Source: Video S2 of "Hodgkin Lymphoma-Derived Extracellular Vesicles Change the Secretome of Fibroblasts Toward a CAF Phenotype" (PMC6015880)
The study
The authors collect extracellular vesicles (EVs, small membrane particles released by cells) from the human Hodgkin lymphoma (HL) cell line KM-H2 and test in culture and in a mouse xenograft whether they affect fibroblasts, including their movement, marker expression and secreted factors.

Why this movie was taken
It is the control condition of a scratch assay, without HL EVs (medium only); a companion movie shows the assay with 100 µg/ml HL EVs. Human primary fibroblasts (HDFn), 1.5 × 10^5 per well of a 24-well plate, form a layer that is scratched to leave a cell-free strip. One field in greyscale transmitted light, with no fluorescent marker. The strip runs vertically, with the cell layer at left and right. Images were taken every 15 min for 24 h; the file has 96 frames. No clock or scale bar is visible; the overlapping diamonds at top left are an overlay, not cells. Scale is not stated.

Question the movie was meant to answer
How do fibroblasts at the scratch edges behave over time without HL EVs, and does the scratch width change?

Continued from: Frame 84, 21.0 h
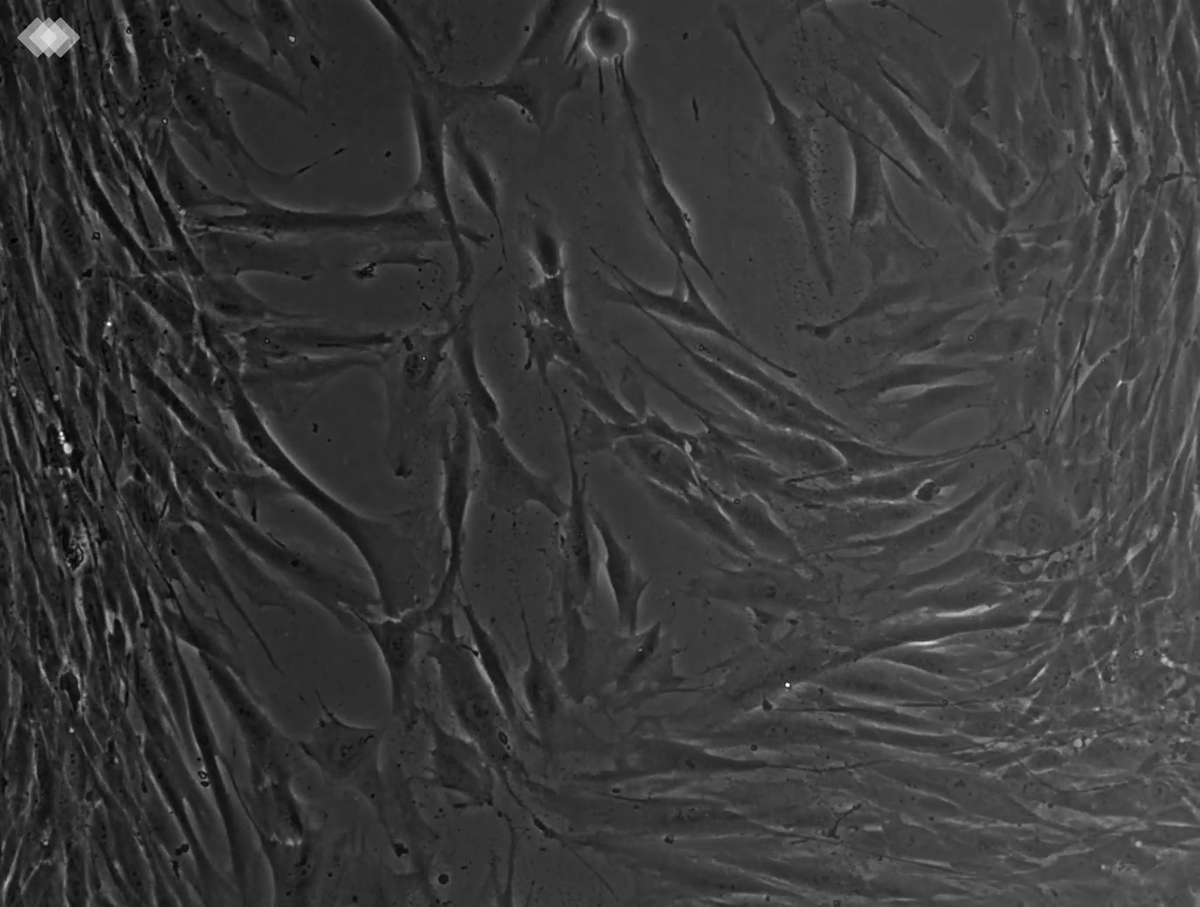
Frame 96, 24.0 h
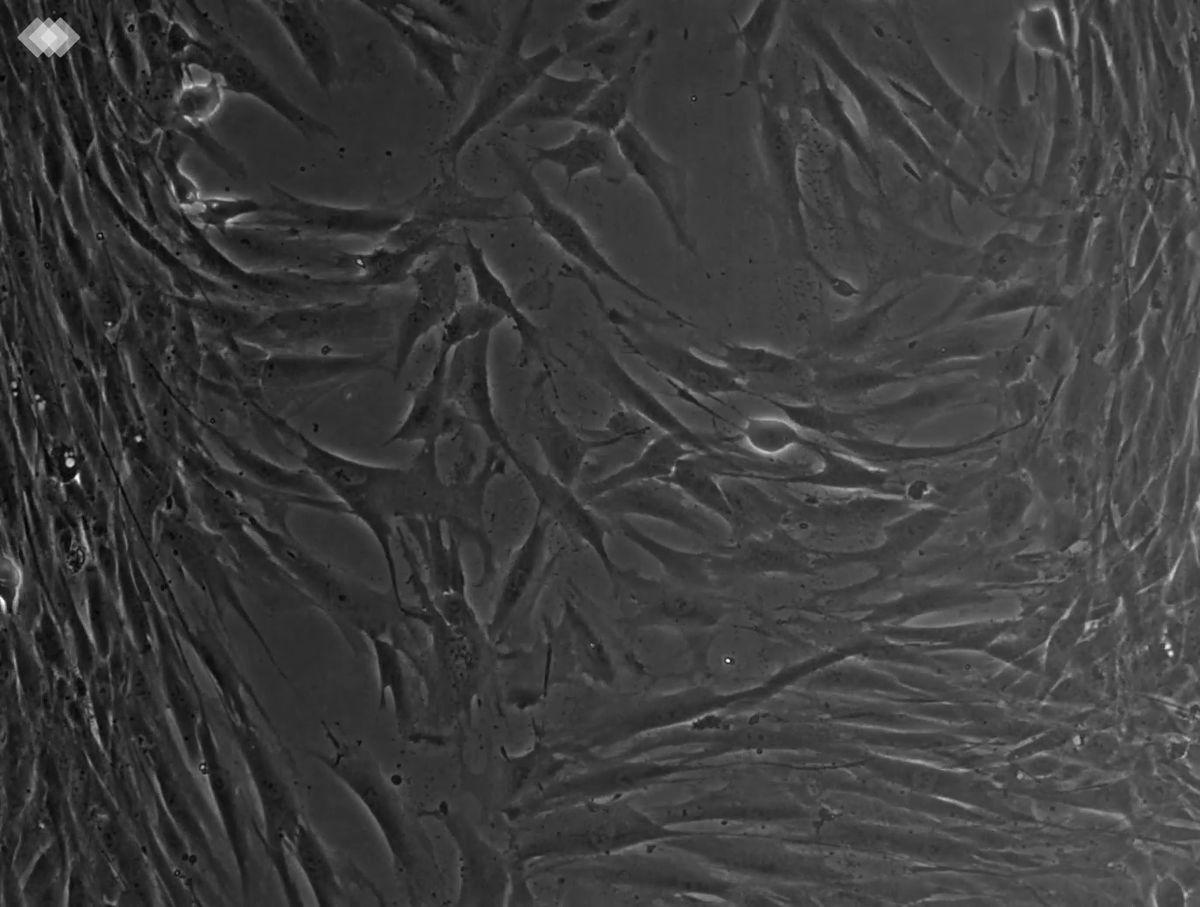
By 24 h, fibroblasts in medium alone have populated most of the gap without sealing it. Parallel spindles from the left edge broaden across mid-gap and shrink the pocket below them, while the lower gap stays linked to the right sheet. Closure is reversible, though. The cell at the junction beside the lower left pocket loses its lower contact by 21.5 h, shortens, rounds at 22.2 h and is dividing by 22.5 h, and the pocket opens further downward. Entry into mitosis probably broke this bridge: in other cells, CDK1–cyclin B1 triggers focal adhesion disassembly at mitotic entry, letting margins retract (PMC9106588). Daughters respread there, but the pocket stays open. Open substrate also persists, most of all in the upper gap.

Divisions continue in the gap and in both sheets. The cell at the top is two by 21.2 h. A mid-gap cell rounds at 21.5 h and looks double at 21.7 h; another rounds at 22.0 h and is paired by 22.5 h. A right-sheet cell is paired by 22.7 h, and a left-sheet cell rounded at 22.7–23.2 h looks paired by 23.5 h. Shared medium factors could support division in both places.

Thus these fibroblasts migrate and proliferate without HL EVs; judging any EV effect requires the companion movie.

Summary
Scratching frees fibroblasts at both edges to crawl into empty substrate. In fibroblasts generally, Rac-driven protrusion, integrin adhesion and myosin contraction power this movement; none was measured here. The edges begin as dense sheets around a nearly cell-free gap (0.0 h). By 5.8 h, tethered spindles extend mainly from the lower right, while most left-edge cells make only short protrusions. From about 7 h, cells release their rears and migrate singly. By 11.9 h they are scattered across mid-gap, while parallel spindles follow from the right. Some meetings end in separation, others in side-by-side alignment or chains. One brief bridge forms at about 13.4 h, and the sheets are linked at two levels by 17.9 h. Cells divide inside the sheets from 1.8 h and at the gap front from 9.3 h, and divisions in the gap become frequent after about 17 h, so division adds cells to a gap filled mainly by crawling. At 24.0 h the gap is largely populated, but pockets persist and one has reopened.

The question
Without HL EVs, the edge fibroblasts extend, detach, migrate individually or as loose streams, and divide. The gap narrows substantially but unevenly. It occupies about three-quarters of the field at 0.0 h; its lower part is roughly half its starting width at 5.8 h, while the upper part lags. At 11.9 h single cells lie ahead of both sheets; at 17.9 h the sheets are linked, and at 24.0 h roughly a sixth of the field is still open, mostly in the upper gap. The movie answers clearly for this field, but only partly for width: once cells scatter and bridge, open area is the better measure. In the companion movie a gap of similar area is essentially closed by about 18 h, but many cells at its left edge already point into the gap at the start. One field each cannot show variability or separate an EV effect from such differences.

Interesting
First, the lower right margin, crisscrossed at the start, advances earlier than the left and the upper right, where cells lie parallel to the cut. Initial alignment may delay entry (moderate confidence; density or matrix could also explain it). Scratching aligned fibroblast sheets along or across their axis, at matched density, would test this.

Second, cells divide in the crowded sheets from the first two hours, well before division appears in the gap. The earliest were probably already cycling, and free space is not required; whether it raises the later rate in the gap is open (high confidence that many are mitoses, low in any cause). A FUCCI reporter or EdU pulses, with unscratched controls and a mitotic blocker, would separate division from migration.

Third, contacts have mixed outcomes, and one pocket reopens after the cell bridging it retracts, rounds at 22.2 h and divides. Mitotic loss of adhesion may undo a bridge, while adhesion and tension may decide whether other cells separate, align or stay linked (moderate for the reopening, low for the contact mechanism). A mitotic blocker, N-cadherin knockdown and traction microscopy could test this.

